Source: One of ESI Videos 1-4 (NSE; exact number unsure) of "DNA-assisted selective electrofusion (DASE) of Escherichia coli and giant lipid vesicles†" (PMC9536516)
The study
The authors strip E. coli HST08 of outer membrane and cell wall and grow them into giant spheroplasts (GSs). These are mixed with synthetic giant vesicles (GVs) of the lipid DOPC. The authors compare two ways of bringing GSs and GVs together before a DC pulse: an AC field, or membrane-anchored DNA.

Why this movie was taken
It is an example of the standard method, NSE (non-selective electrofusion), without DNA constructs. An AC field (1.9 MHz, 4 V RMS) first gathers the objects into chain-like aggregates; a DC pulse (50 µs, 600 V/mm) is then applied at about 0 s. Spinning-disk confocal, single panel. Green: TopFluor cholesterol, GV membrane. Red: FM4-64, GS cytoplasmic membrane. Blue: SYTO41, GS nucleoid (DNA). The printed clock runs from 0.00 to 6.12 s over 19 frames, about 0.34 s apart. Scale bar 5 µm.

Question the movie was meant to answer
What, if anything, happens to the membranes and the nucleoid stain of neighbouring GSs and GVs after the pulse?

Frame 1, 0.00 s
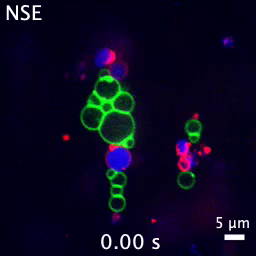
Giant spheroplasts (GSs) are living-derived compartments: E. coli stripped of outer membrane and wall, so only the cytoplasmic membrane, labelled by FM4-64, holds in the cytoplasm and its SYTO41-stained DNA. The giant vesicles (GVs) are protein-free DOPC sacs marked by TopFluor cholesterol. An AC field polarises both kinds of body, and their induced dipoles attract end to end whatever the membrane type. The DC pulse should then briefly raise the voltage across the membranes, most strongly where they face the electrodes. If pores open on both sides of a contact, the bilayers can join and the contents mix; pores elsewhere may only leak or rupture a body.

Here the aggregates are assembled and no fusion is evident. In the main chain, a GS about 6 µm wide sits between the largest GV, about 9 µm, and a string of small GVs, with two more GSs at the far end. Neighbouring GVs press into flattened walls that still divide their lumens. The GS stays rounded, SYTO41 fills it almost to its membrane, and the adjoining GV lumens lack the dye. An FM4-64-rich patch at its contact with the large GV is probably extra membrane or a small attached spheroplast. A second chain holds smaller, irregular GSs between GVs. Most available contacts are GV–GV, which this non-selective method cannot avoid.

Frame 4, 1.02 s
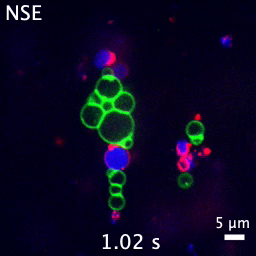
No neighbouring compartments have fused by 1.02 s. The walls dividing the large GVs persist, and the main GS stays about 6 µm wide, with SYTO41 inside and FM4-64 around it. The large GV gains no SYTO41 and its TopFluor rim no FM4-64, so neither contents nor membrane have mixed across that contact.

The pulse has probably not been given yet, whatever the clock zero means: most companion recordings with the same clock are equally quiet at this stage. The AC field alone then holds these bodies in tight contact without joining them, as expected if two bilayers fuse only once a strong pulse breaks them down. A pulse whose pores resealed without fusion cannot be excluded here, because even micrometre-sized pores in phosphatidylcholine vesicles last only about 50 ms (PMC8188222), less than one frame, and dye bound to DNA escapes poorly.

The clearest changes are in the second chain. Its lower GV gives a smaller, hazier outline with a TopFluor spot now inside it, most likely because it is moving vertically and the confocal plane cuts nearer its cap; lipid or dye entering the lumen is less likely. The upper pair of GVs shifts and its shared contact looks broader, yet a wall still divides it, so these bodies are rearranging rather than fusing.

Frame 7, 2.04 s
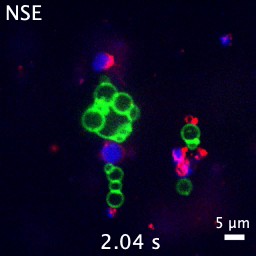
The pulse has most likely just been given, because the GV cluster reorganises abruptly between 1.70 and 2.04 s after holding its shape since the start. Four companion recordings of the same study, with the same clock, also show their first change at 2.04 s; in one, the dye YOYO-1 first stains vesicles and spheroplasts then, as expected of a pulse that opens membranes. The calm before is therefore probably the stage before the pulse.

The large GV loses its rounded outline and gives a smaller section, with crumpled TopFluor-rich membrane along its side near the GS. The small central GV and its neighbour are replaced by a dense TopFluor clump, while another small GV appears on the opposite flank. Poration could cause this if vesicles lost volume or small ones collapsed, leaving excess membrane; the cluster may also have rotated or shifted vertically. GV–GV fusion is possible within the clump, but no larger, rounded product is visible.

The main GS is still a separate body, but it is changing too. Its section narrows from about 6.3 to 5.4 µm, its SYTO41 falls by over a tenth and its FM4-64 rim by nearly half. The large GV's lumen gains no SYTO41, so the DNA has not visibly crossed. The GS may have slipped partly out of the confocal plane or begun to lose contents after poration.

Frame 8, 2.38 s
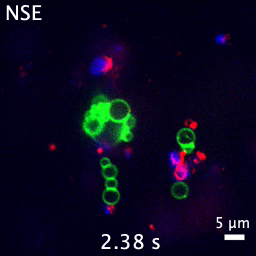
The main GS is lost from its place between the large GV and the small-GV string: its SYTO41-filled body, about 5.4 µm wide at 2.04 s, is gone by 2.38 s. Only a faint SYTO41 haze remains at the large GV's base, with small FM4-64 bodies nearby that may be the membrane patches once attached to the GS. The GV cluster and string move toward each other, narrowing the gap from nearly 6 to about 3.5 µm, as expected if a spacer between field-attracted bodies is removed.

The GS may have ruptured, moved out of the confocal plane, or fused with the large GV. The GV's facing wall, bright in TopFluor at 2.04 s, has become faint at the same moment, which fits foreign membrane joining it, although tilt of the wall could also dim it. Fusion should leave diluted SYTO41 in that lumen and FM4-64 in its membrane; neither is clear, so it is unproven. The bodies around the pair have not left the plane together, since the string stays sharp, so a general focus shift does not explain the loss.

The TopFluor-rich clump expands as two adjoining GVs blur or shrink, suggesting collapse and membrane piling up, or cluster rotation. The small-GV string keeps its dividing walls.

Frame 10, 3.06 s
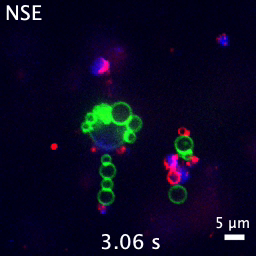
The large GV now most likely holds the missing GS's contents, making GS–GV fusion the leading explanation for that loss. SYTO41 builds from a faint haze at its base at 2.38 s, through a thin arc along the lower wall at 2.72 s, to a dim, broad signal bounded by the faint TopFluor outline at 3.06 s. Signal strongest on the former GS side suits DNA entering there and spreading slowly; merging a 6 µm GS with a 9 µm GV would dilute contents about fourfold.

TopFluor along that arc is only about a third as bright as the same GV's wall was before 2 s. Unlabelled GS lipid mixing in would lower it, but by only about a third on surface area, so something else must contribute: perhaps outer lamellae peeled away into the TopFluor-rich clump. FM4-64 is obvious only in attached bodies. A spheroplast lying above or below the plane therefore remains possible.

The gap to the small-GV string narrows to about 2 µm, consistent with continuing attraction. Around the clump, some GVs shrink while others sharpen, favouring cluster rotation alongside any collapse. In the second chain, GS bodies shift apart without visibly passing SYTO41 or FM4-64 to adjoining GVs.

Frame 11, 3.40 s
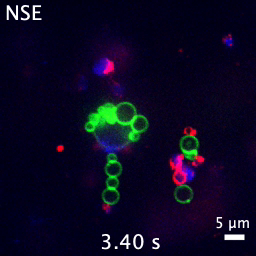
The large GV keeps its dim SYTO41 signal, but the DNA is not spreading evenly through the lumen: the stain now gathers in a brighter crescent along the lower wall, where the GS used to sit. This weakens my earlier picture of steady spreading. Unbound dye would cross a 9 µm lumen in well under a second, so the crescent is more likely DNA-bound dye, perhaps a compact nucleoid mass held near the entry site. The lower membrane is a thin, weakly TopFluor-labelled arc, still compatible with dilution by GS lipid, though no clear FM4-64 rim has appeared.

The brightest SYTO41 lies at or under 1 µm beyond that arc. The dyes appear to be recorded one after another while the chain drifts about 1 µm per frame, so this offset cannot place the DNA inside or outside the wall. A GS remnant pressed against the outside, or a body above or below the plane, remains possible. Fusion still leads, but is not proven.

The small-GV string now nearly reaches the crescent without visibly taking up dye. Small GVs around the clump change section again, favouring rotation or vertical movement, while the second chain shows no new mixing.

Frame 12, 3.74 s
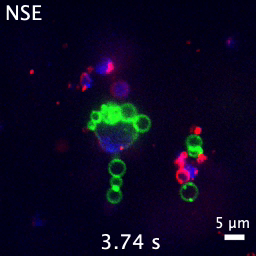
The GS's membrane dye now appears in the large GV's wall, the first sign that membrane as well as DNA has joined it. A faint FM4-64 line runs along both flanks of the lower wall, clearer than in the brighter TopFluor wall of the unfused string GV, so spill-over of TopFluor light does not explain it. One bright FM4-64 spot also sits on this wall; it may be GS membrane or a small attached body. FM4-64 can move between membranes through water, but then the string GV, which also touched the GS, should have gained it too.

SYTO41 forms a patch several micrometres wide in the lower lumen on the former GS side, bounded by the thin, weakly TopFluor-labelled wall. DNA and FM4-64 in one outline strengthen GS–GV fusion and weaken the idea of a remnant pressed outside. The patch is still uneven, as expected if a bulky nucleoid disperses far more slowly than small solutes. A GS overlapping the GV vertically is not excluded.

The string's nearest small GV fades to a TopFluor haze while two GSs beyond the clump come into focus, so vertical movement explains its loss better than fusion. The second chain drifts without visible mixing.

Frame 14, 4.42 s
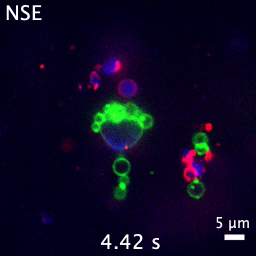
The large GV now carries GS membrane dye around much of its exposed wall. FM4-64, first traced at 3.74 s, persists as a thin, continuous line along both flanks beside weak TopFluor, with the same bright spot near the tip. Membrane mixing therefore joins DNA transfer as evidence of GS–GV fusion.

The SYTO41 patch, lopsided at 3.74 s, becomes a thinner, more even crescent reaching up both sides of the lower wall by 4.42 s, with a slightly stronger haze in the upper lumen. Loosening nucleoid DNA could do this, but so could a nucleoid turning through the optical section; the tip dims only a little, so most of the DNA has not moved far.

The GS beyond the clump comes into sharper focus with an FM4-64 rim around evenly filled SYTO41, showing what an unfused GS looks like: strong rim, no TopFluor, no gradient. The large GV's wall carries both membrane dyes weakly in one outline, which makes an overlapping intact GS unlikely.

The flanking GV and lower string GVs blur or shrink, consistent with vertical movement. The second chain shows no visible mixing.

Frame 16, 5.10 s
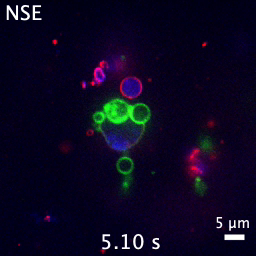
The large GV still holds the DNA as a cohesive mass near its probable entry site. SYTO41 thickens again into a lopsided patch in the lower lumen, with only dim stain toward the GV clump. A nucleoid turning or shifting through the optical section would probably look like this, and it favours that reading of the thinner crescent at 4.42 s over steady dispersal.

The bright FM4-64 spot fades to a trace by 5.10 s, probably leaving the plane, but both flanks of the wall keep their faint, continuous FM4-64 beside weak TopFluor. This line is roughly two-fifths as strong as the GS's rim was before 2 s. Spreading the GS's membrane over the combined surface should leave about a third, so the wall looks like a single mixed GS–GV membrane.

The dense clump resolves into a rounded, TopFluor-filled vesicle about 6 µm wide beside a clear-lumened GV about 5 µm wide. Nested membranes now explain it better than collapse; GV–GV fusion remains possible. The neighbouring GS sharpens and widens slightly while the second chain blurs, so vertical movement accounts for much of this. That GS keeps its FM4-64 rim and SYTO41, showing no fusion.

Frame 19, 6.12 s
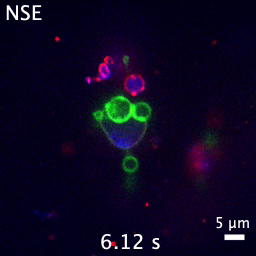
The large GV remains a GS–GV fusion product whose DNA has only partly dispersed. SYTO41 stays graded for another second, densest at the tip where the GS sat and faint toward the GV clump, as expected of a slowly loosening nucleoid. Faint FM4-64 still accompanies TopFluor along both flanks of the wall in every frame since 3.74 s, so the mixed membrane is a lasting state rather than a passing body.

The wall's TopFluor also stays at about a third of its level before 2 s. Walls of the unfused string GV dim too, but by only about a quarter, so focus or bleaching explains part and GS lipid another part. Lost outer lamellae, or quenching by FM4-64, could supply the rest; both are guesses.

The TopFluor-filled GV gradually shows a clearer lumen and no SYTO41, so internal membranes probably left the section. The unfused GS keeps its DNA while FM4-64 spots, possibly membrane folds or attached bodies, appear on its rim. The second chain blurs out of focus without visible mixing. Fusion thus appears limited to one pair among the bodies that can be followed.

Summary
The AC field polarises giant spheroplasts (GSs) and giant vesicles (GVs) and draws them into chains. A DC pulse can then porate the touching bilayers, letting them join. From 0 to 1.70 s, GV walls still divide their lumens and the main GS keeps its SYTO41-stained DNA. Between 1.70 and 2.04 s the GV cluster reorganises abruptly, and the GS gives a smaller, dimmer section. By 2.38 s the main GS is missing.

SYTO41 then appears in the adjoining large GV, as a thin arc at 2.72 s and a broader signal by 3.06 s. It stays densest on the former GS side to 6.12 s. FM4-64 appears in the GV's dim TopFluor wall at 3.74 s and stays. GS–GV fusion, completed between about 2.0 and 2.7 s, explains this best. The DNA apparently entered as a cohesive mass and loosened little. The remaining string nearly closed the gap, as dipole attraction would predict. Rotation and vertical movement probably explain much of the other change in the GVs. A neighbouring GS and the second chain show no mixing.

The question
Largely answered. One GS most likely fused with one GV: the GS is separate at 2.04 s and missing at 2.38 s, and SYTO41 lies inside the GV from 3.06 to 6.12 s, most convincingly from 3.74 s. The nucleoid stain moves with the GS contents but does not even out. Membrane mixes too: FM4-64 lines both flanks of the wall from 3.74 s, at about two-fifths of the GS's earlier rim, close to the third expected from the combined area, while TopFluor there falls to about a third.

The joining itself is not resolved. GV–GV fusion cannot be separated from rotation or nested vesicles. Four companion recordings also show their first change at 2.04 s, so the pulse probably fell between 1.70 and 2.04 s and fusion followed within a frame or two, rather than lagging a pulse at 0 s. One further recording changed earlier, at 0.68 s, so this timing is inferred. One movie cannot give a fusion rate.

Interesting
1. The DNA stays on its entry side for over 3 s. In a companion recording of the same method, SYTO41 reached most of the fused GV within about 1 s, with a denser clump inside, so retention differs between pairs. The nucleoid here may remain compact, or be tethered to former GS membrane. I am fairly sure of the asymmetry but unsure of its cause. A GS expressing soluble fluorescent protein would show whether small contents spread first; DNase inside the GV would test whether DNA integrity holds the dye there.

2. The fused wall loses more TopFluor than lipid dilution predicts: about two-thirds rather than one-third. General dimming accounts for some. Energy transfer to incoming FM4-64 could quench it, or a multilamellar GV could have shed outer layers into the clump. This is a guess. TopFluor should recover if FM4-64 is bleached; GSs without FM4-64 offer a second control.

3. The product widens from about 9 to 11 µm and tapers toward the string. Adding the GS's volume alone would make a sphere about 10 µm wide with membrane to spare, so the surplus could let the AC field stretch it. I am moderately sure of the shape, less of growth beyond the added volume, because the section moves. Fast z-stacks, with the AC field switched off afterwards, would separate these.

